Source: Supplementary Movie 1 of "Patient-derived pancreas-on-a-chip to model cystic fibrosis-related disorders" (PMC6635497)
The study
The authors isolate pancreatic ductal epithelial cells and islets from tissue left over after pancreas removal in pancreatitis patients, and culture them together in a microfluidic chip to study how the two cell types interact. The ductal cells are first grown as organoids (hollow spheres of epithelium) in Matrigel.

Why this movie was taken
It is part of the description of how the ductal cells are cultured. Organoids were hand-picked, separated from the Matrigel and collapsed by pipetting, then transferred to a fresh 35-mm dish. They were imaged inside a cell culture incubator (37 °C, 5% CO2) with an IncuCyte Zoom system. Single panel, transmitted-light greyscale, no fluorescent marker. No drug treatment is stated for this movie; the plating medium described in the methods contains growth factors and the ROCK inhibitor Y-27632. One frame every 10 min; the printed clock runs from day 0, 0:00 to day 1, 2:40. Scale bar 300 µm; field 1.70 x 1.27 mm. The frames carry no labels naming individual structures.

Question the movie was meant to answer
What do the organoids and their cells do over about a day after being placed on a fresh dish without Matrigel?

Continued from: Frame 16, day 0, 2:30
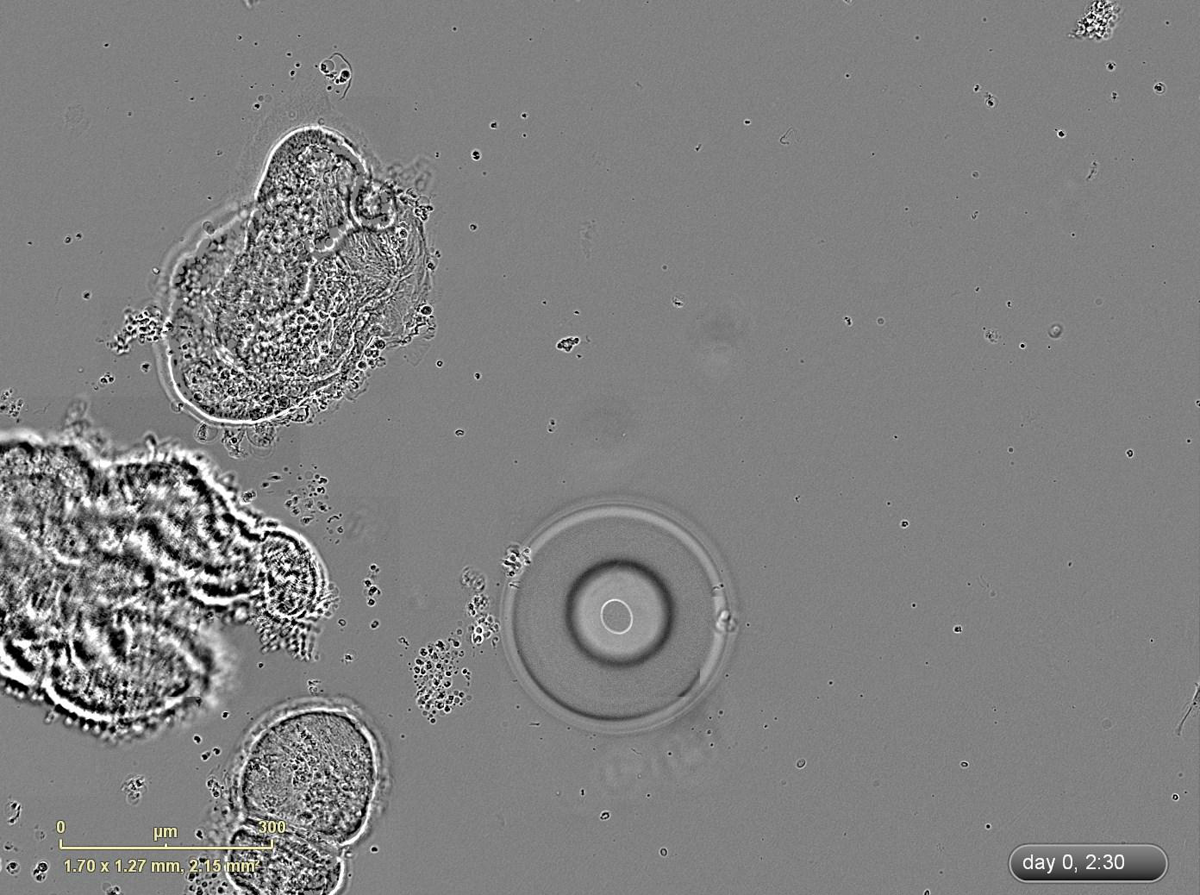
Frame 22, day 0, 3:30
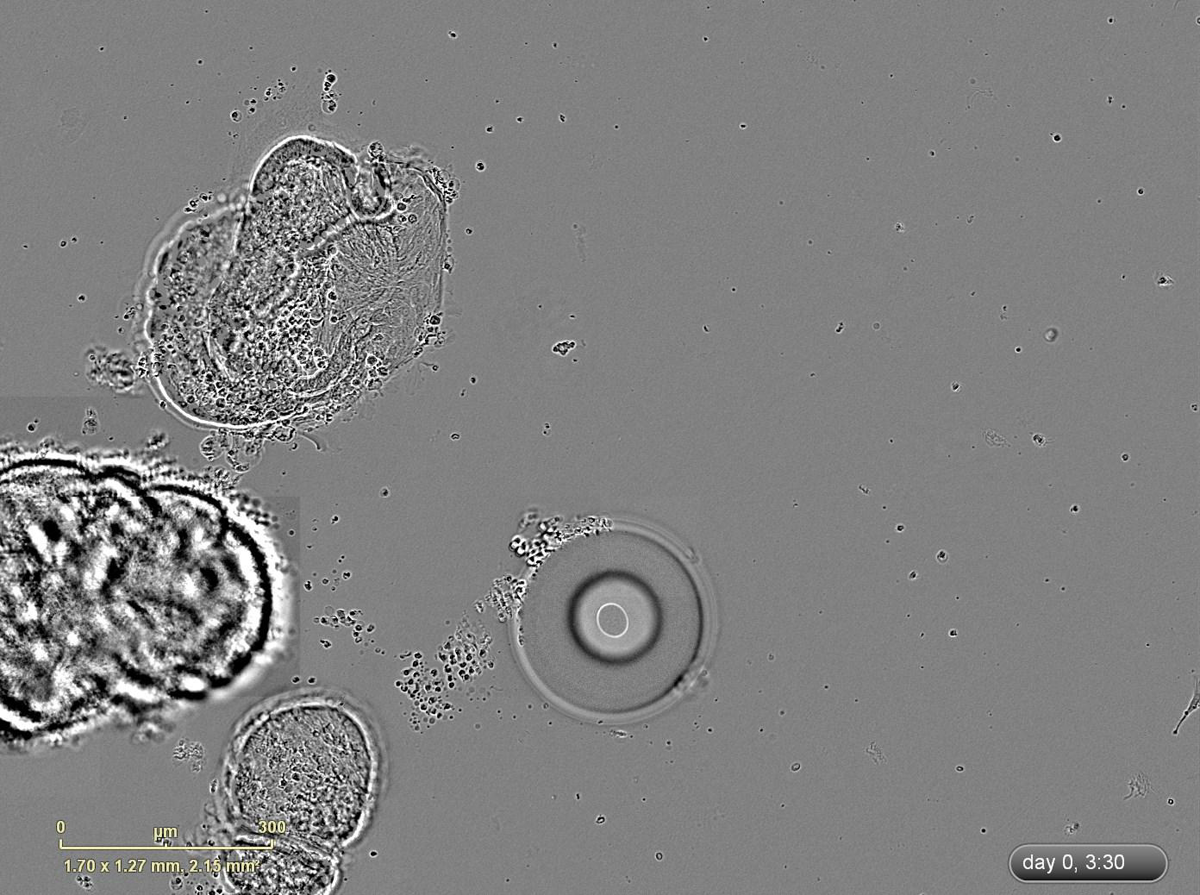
The longer settled organoid is now clearly spreading on one side. The thin patch that had been opening beside its body has become a broad sheet crossed by fine lines that fan toward the outer margin. That margin has advanced about 25 µm over the hour, faster than before, and small fan-shaped protrusions lead it at its lower corner. This pattern supports epithelium stretched between the thick body and integrin contacts at the edge, with the folded wall supplying cells. The opposite flank has also moved out by about 20 µm, but behind a blurred rim, so it may only be bulging. The small knob has narrowed into the crease, so its rounding was temporary.

The floating organoid repeats nearly the same series of poses about every 40 minutes with its lobes preserved, so it is turning as a rigid body, perhaps more than once per cycle since images come ten minutes apart. Fluid motion is the likely driver, since ductal primary cilia are generally non-motile.

The lobed organoid keeps its cleft, and the isolated cell stays anchored, with more of its tapered body in view.

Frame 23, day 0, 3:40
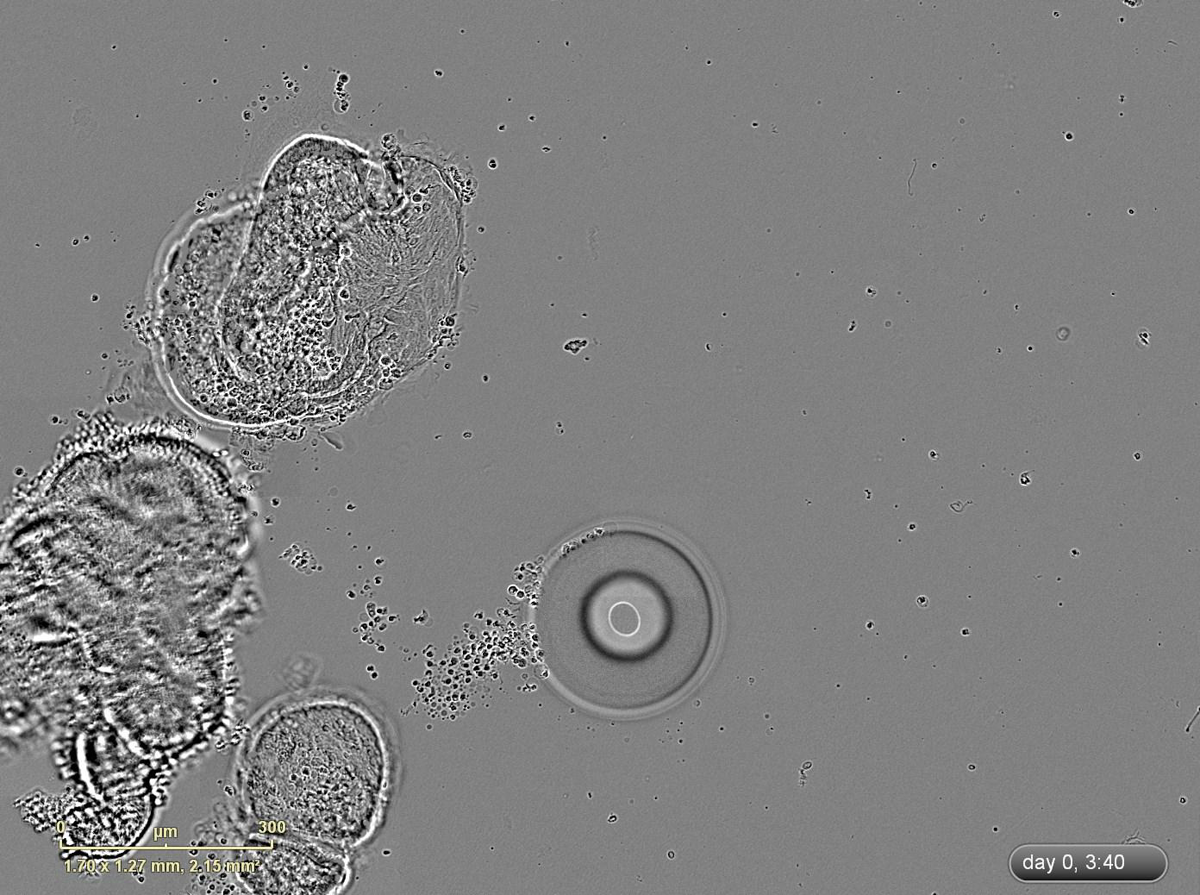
The longer settled organoid keeps spreading on its thin side. Allowing for field drift, the outer margin moves out by roughly 8–10 µm in these ten minutes, which at least matches its pace over the previous hour. Elongated cells can be made out across the sheet, aligned between the thick body and the margin, and fine protrusions lead the edge. The crease below the upper lobe is less sharp, so slack wall is probably still being fed into the sheet as the edge pulls. Some of the lines may be wrinkles in a loosely stretched wall, but a margin that keeps advancing on the dish favours traction over passive unfolding.

The floating organoid has swung round to show its knob and tuft of cells beside the lobed neighbour, much as in its earlier turns. This supports rigid-body turning by fluid flow. Loose cells near it also drift, whereas the isolated cell's tail stays anchored. The lobed organoid keeps its cleft, with no sheet emerging.

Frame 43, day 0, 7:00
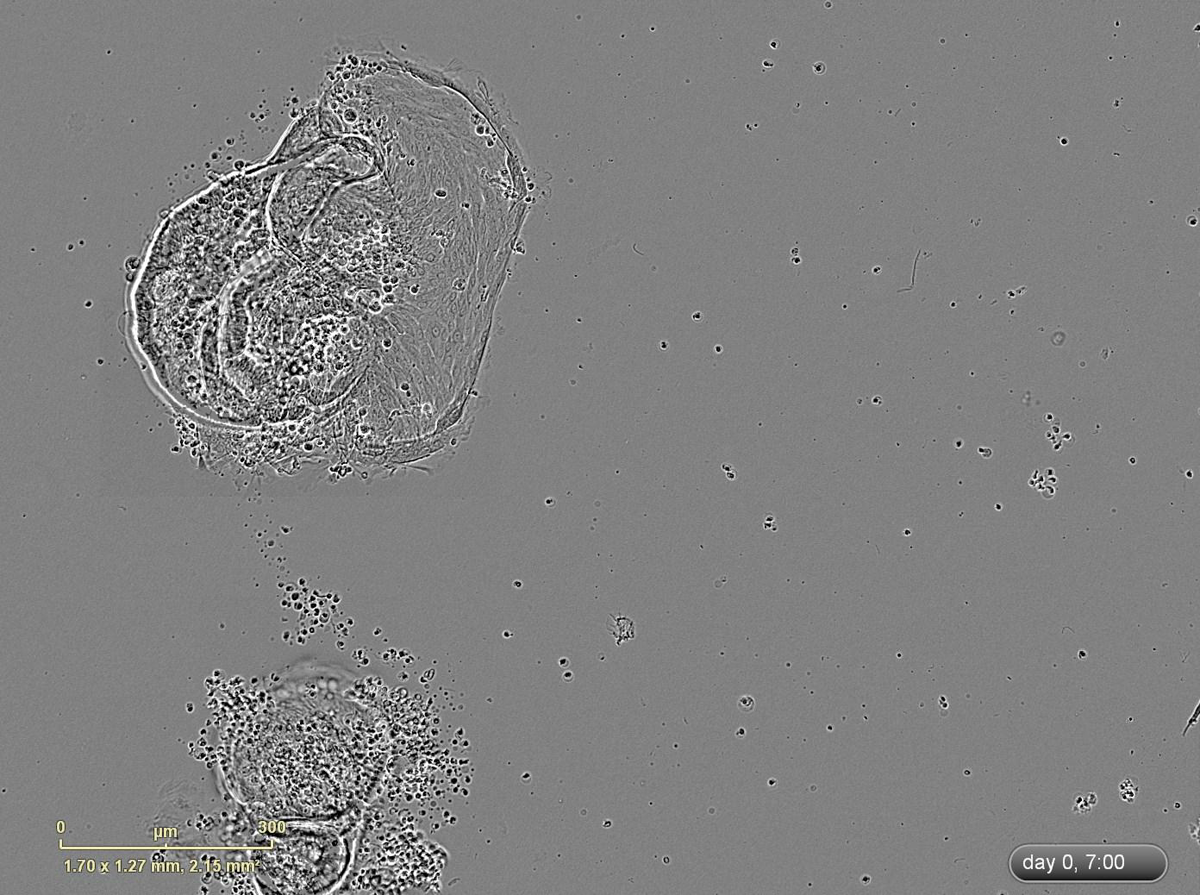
The longer settled organoid's side sheet has become a steady collective outgrowth. It now covers roughly twice the area and extends past the thick body, with its margin advancing about 95 µm sideways, close to 30 µm per hour, and about 130 µm along the top. Elongated cells, many with visible nuclei, fan toward a margin edged by flattened cells lying parallel to it, with fine protrusions beyond. Integrin contacts at the edge are probably pulling junction-linked cells outward. Division is too slow to supply this growth, so flattening and unfolding of the folded body, whose upper lobe has shrunk to a narrow fold, probably do. The opposite flank keeps a smooth rim and advances only about 30 µm, so spreading is polarized.

The lobed organoid keeps its cleft, with no clear sheet. Rounded cells around it largely drifted in as the disc shrank and vanished, so they need not be newly shed; the disc was probably a dissolving bubble. The floating organoid has left its neighbours, so it never attached to them. Another unattached one, roughly 300 µm across, appeared beside the spreading sheet at 5:00 while the first was still in view, then swept across the open dish and was gone by 5:30. Attachment therefore differs between organoids in the same dish, perhaps because some never settle long enough to grip.

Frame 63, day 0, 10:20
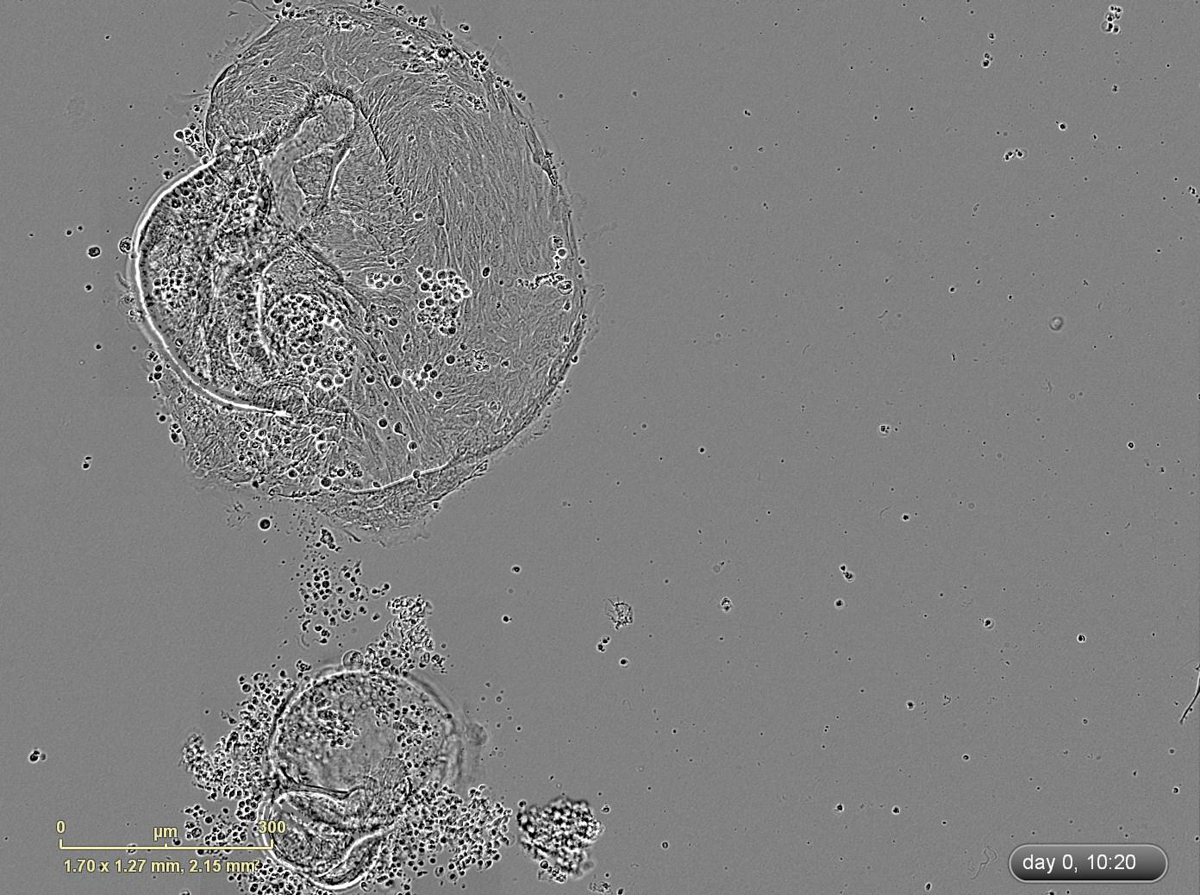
The longer settled organoid is unfolding into an increasingly rounded epithelial sheet. Its existing front advances steadily, about 90 µm more at close to its earlier pace. A second front has spread from the upper fold, and the ragged protrusions below have filled into a continuous apron that passes beyond the old edge band. The thick body shrinks, with elongated cells streaming from it, supporting recruitment of folded epithelium. A cluster of rounded cells on the sheet also shifts outward, probably carried by cells moving beneath it, so motion seems to extend behind the leading edge. The thick, smooth flank remains nearly stationary, perhaps because its curved wall has few basal contacts with the dish.

The lobed organoid shifts roughly 80 µm without producing a sheet, so I was wrong to call it settled. Weak adhesion may explain its delay. Around it, rounded cells gather into clumps that drift. The floating organoid, or a similar one, briefly reappeared nearby, then left.

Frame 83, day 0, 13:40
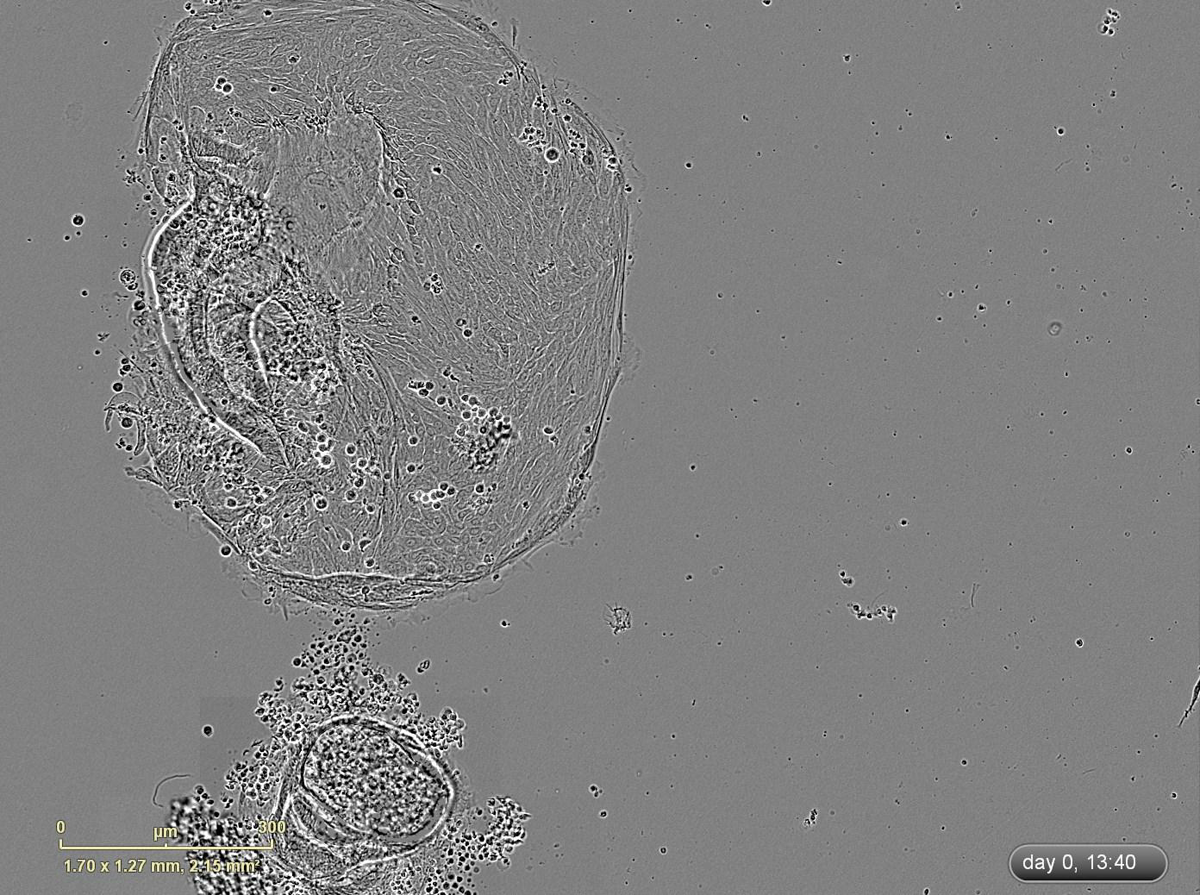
The sheet is now spreading most strongly to either side of the thick body, so outgrowth is becoming less one-sided. The original front slows to about 60 µm over these 3 h 20 min, while the apron below and the upper-left front each gain about 80–100 µm. The shrinking body supplies this growth: the upper fold flattens almost into the sheet, and the stiff flank shifts downward and loses curvature, as if fronts on both sides are stretching it. The epithelium stays continuous, its margin drawn into a smooth band of elongated cells with thin lamellae beyond. Such bands often carry tensile actomyosin cables, though none is labelled here. Many interior cells look polygonal, as in a settled epithelium.

The cluster of rounded cells moves about 200 µm, faster than the nearest front, so my idea that it simply rides the sheet is doubtful; it may slide or be swept by fluid.

The lobed organoid shifts another 60 µm and becomes a thick-walled oval packed with granular material, perhaps dead cells gathering in the lumen. By the end of the interval it shows its first outgrowth: a narrow, finely lined fringe, about 50 µm wide and partly hidden by loose cells, has appeared beyond one flank. Its cells have probably begun to grip the dish, many hours after those of the larger organoid.

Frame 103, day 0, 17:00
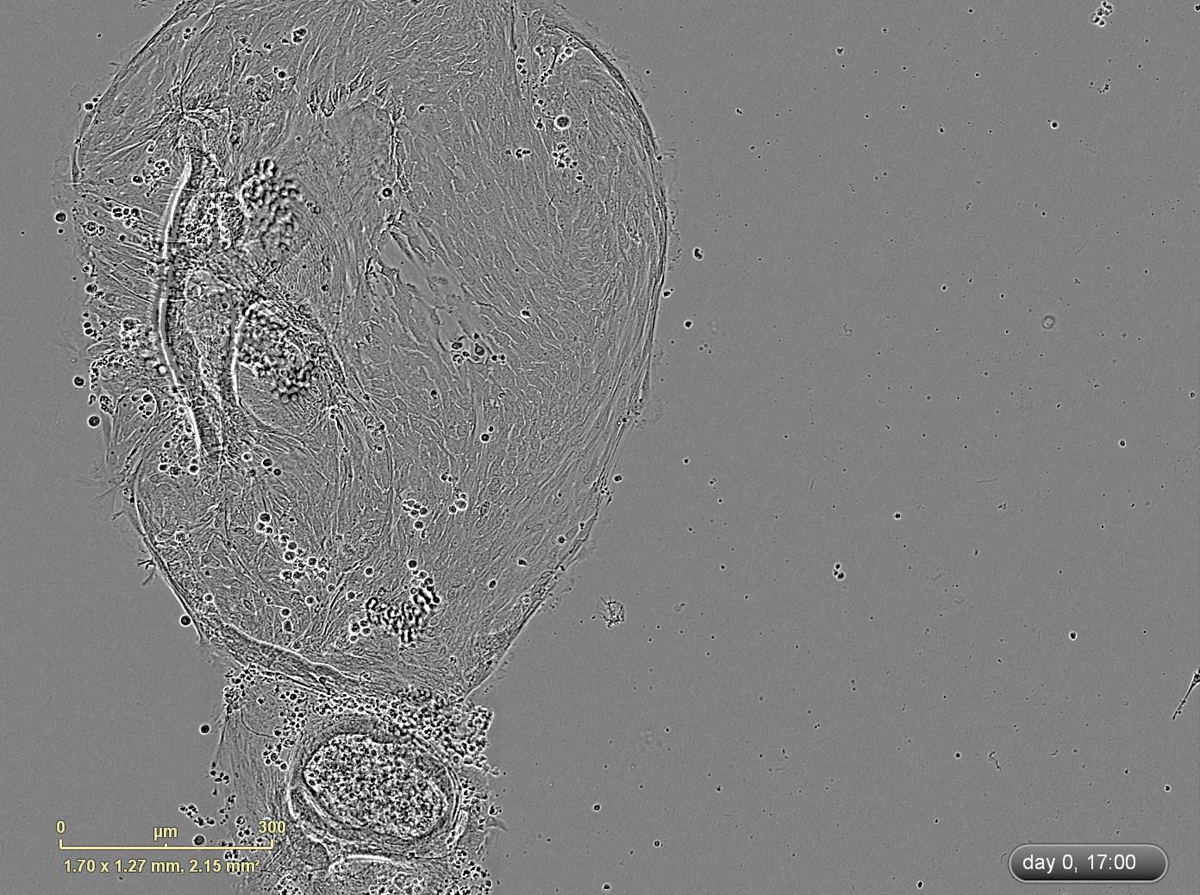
The second organoid's narrow fringe has opened into a real sheet. A thin, finely lined veil fans from its left flank within the first half hour of the interval and persists, and a fainter apron appears opposite by 17:00, while its body stays put after hours of drifting. Integrin adhesion probably came first and let cells crawl out. Its dense, granular centre may be dead cells held in the lumen, but its wall remains intact enough to supply migrants.

The large sheet now surrounds its thick body. Cells fan about 100 µm beyond the once-stationary flank, whose rim has straightened into a ridge inside the sheet, so that flank was delayed rather than unable to adhere. The right front gains about 60–75 µm, while the lower front gains about 130 µm and tapers toward the second organoid, nearly closing the gap. Mechanical linkage or chemical attraction could shape this; fusion is not visible. Small smooth patches between elongated interior cells suggest the epithelium is being stretched.

Cell clumps crossing the sheet within tens of minutes are probably carried by fluid.

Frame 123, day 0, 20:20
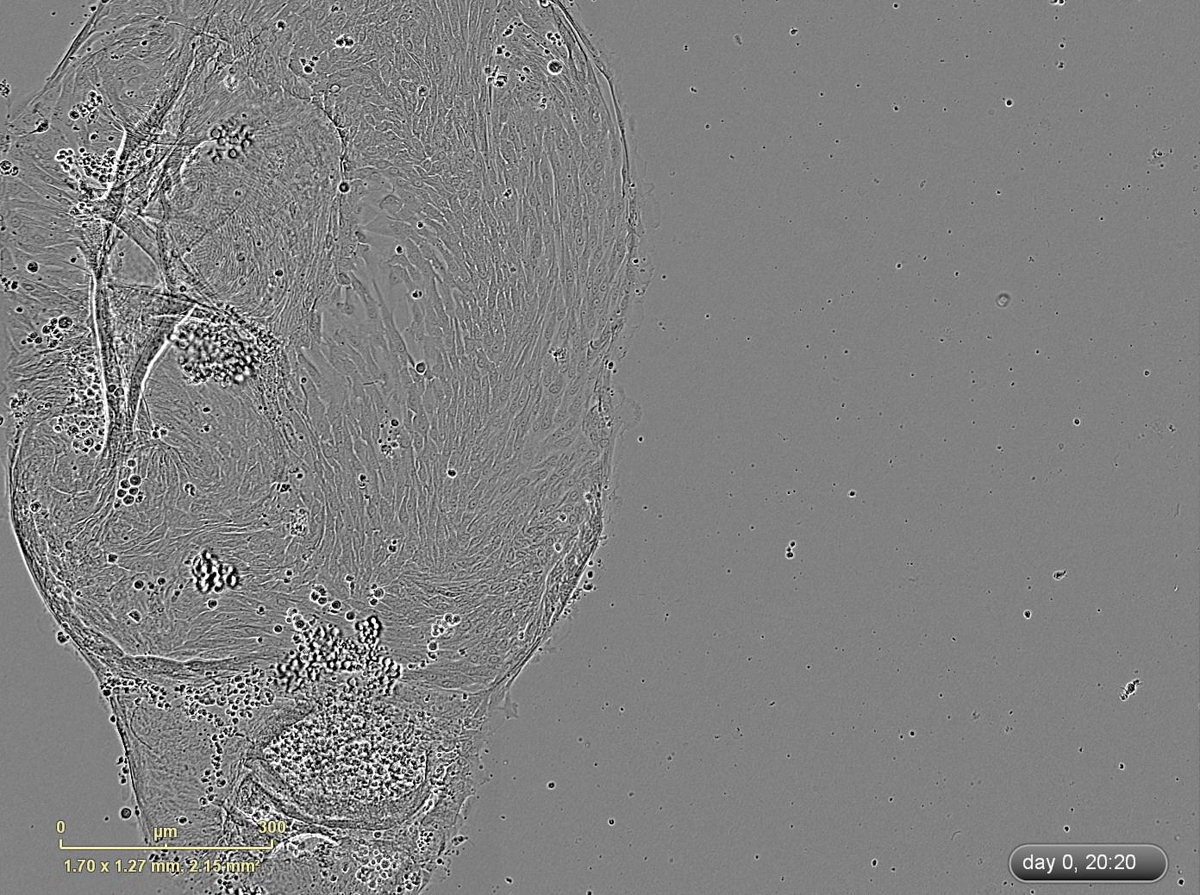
The two organoids' sheets have met, and tension is now reshaping the combined epithelium. Allowing for field drift, the large sheet's lower tip barely advances, while it gains about 70–115 µm on the flanks to either side, so its taper becomes blunt; this weakens my suggestion of attraction toward the second organoid. That organoid spreads about 50–75 µm on each side and its thick wall loses definition, as if flattening into the veil. Their outer margins now run together, but a dense band remains over part of the contact, so shared junctions are unproven.

The thick body opens into narrow, taut-looking cords around rounded patches of flat cells, probably remnant folds pulled from opposing fronts. On the left, ragged protrusions give way to a smooth bulging band, perhaps actomyosin-rich. The right front slows to about 15–25 µm.

The isolated cell has shortened near its tail's anchorage, so its polarity did not become sustained migration.

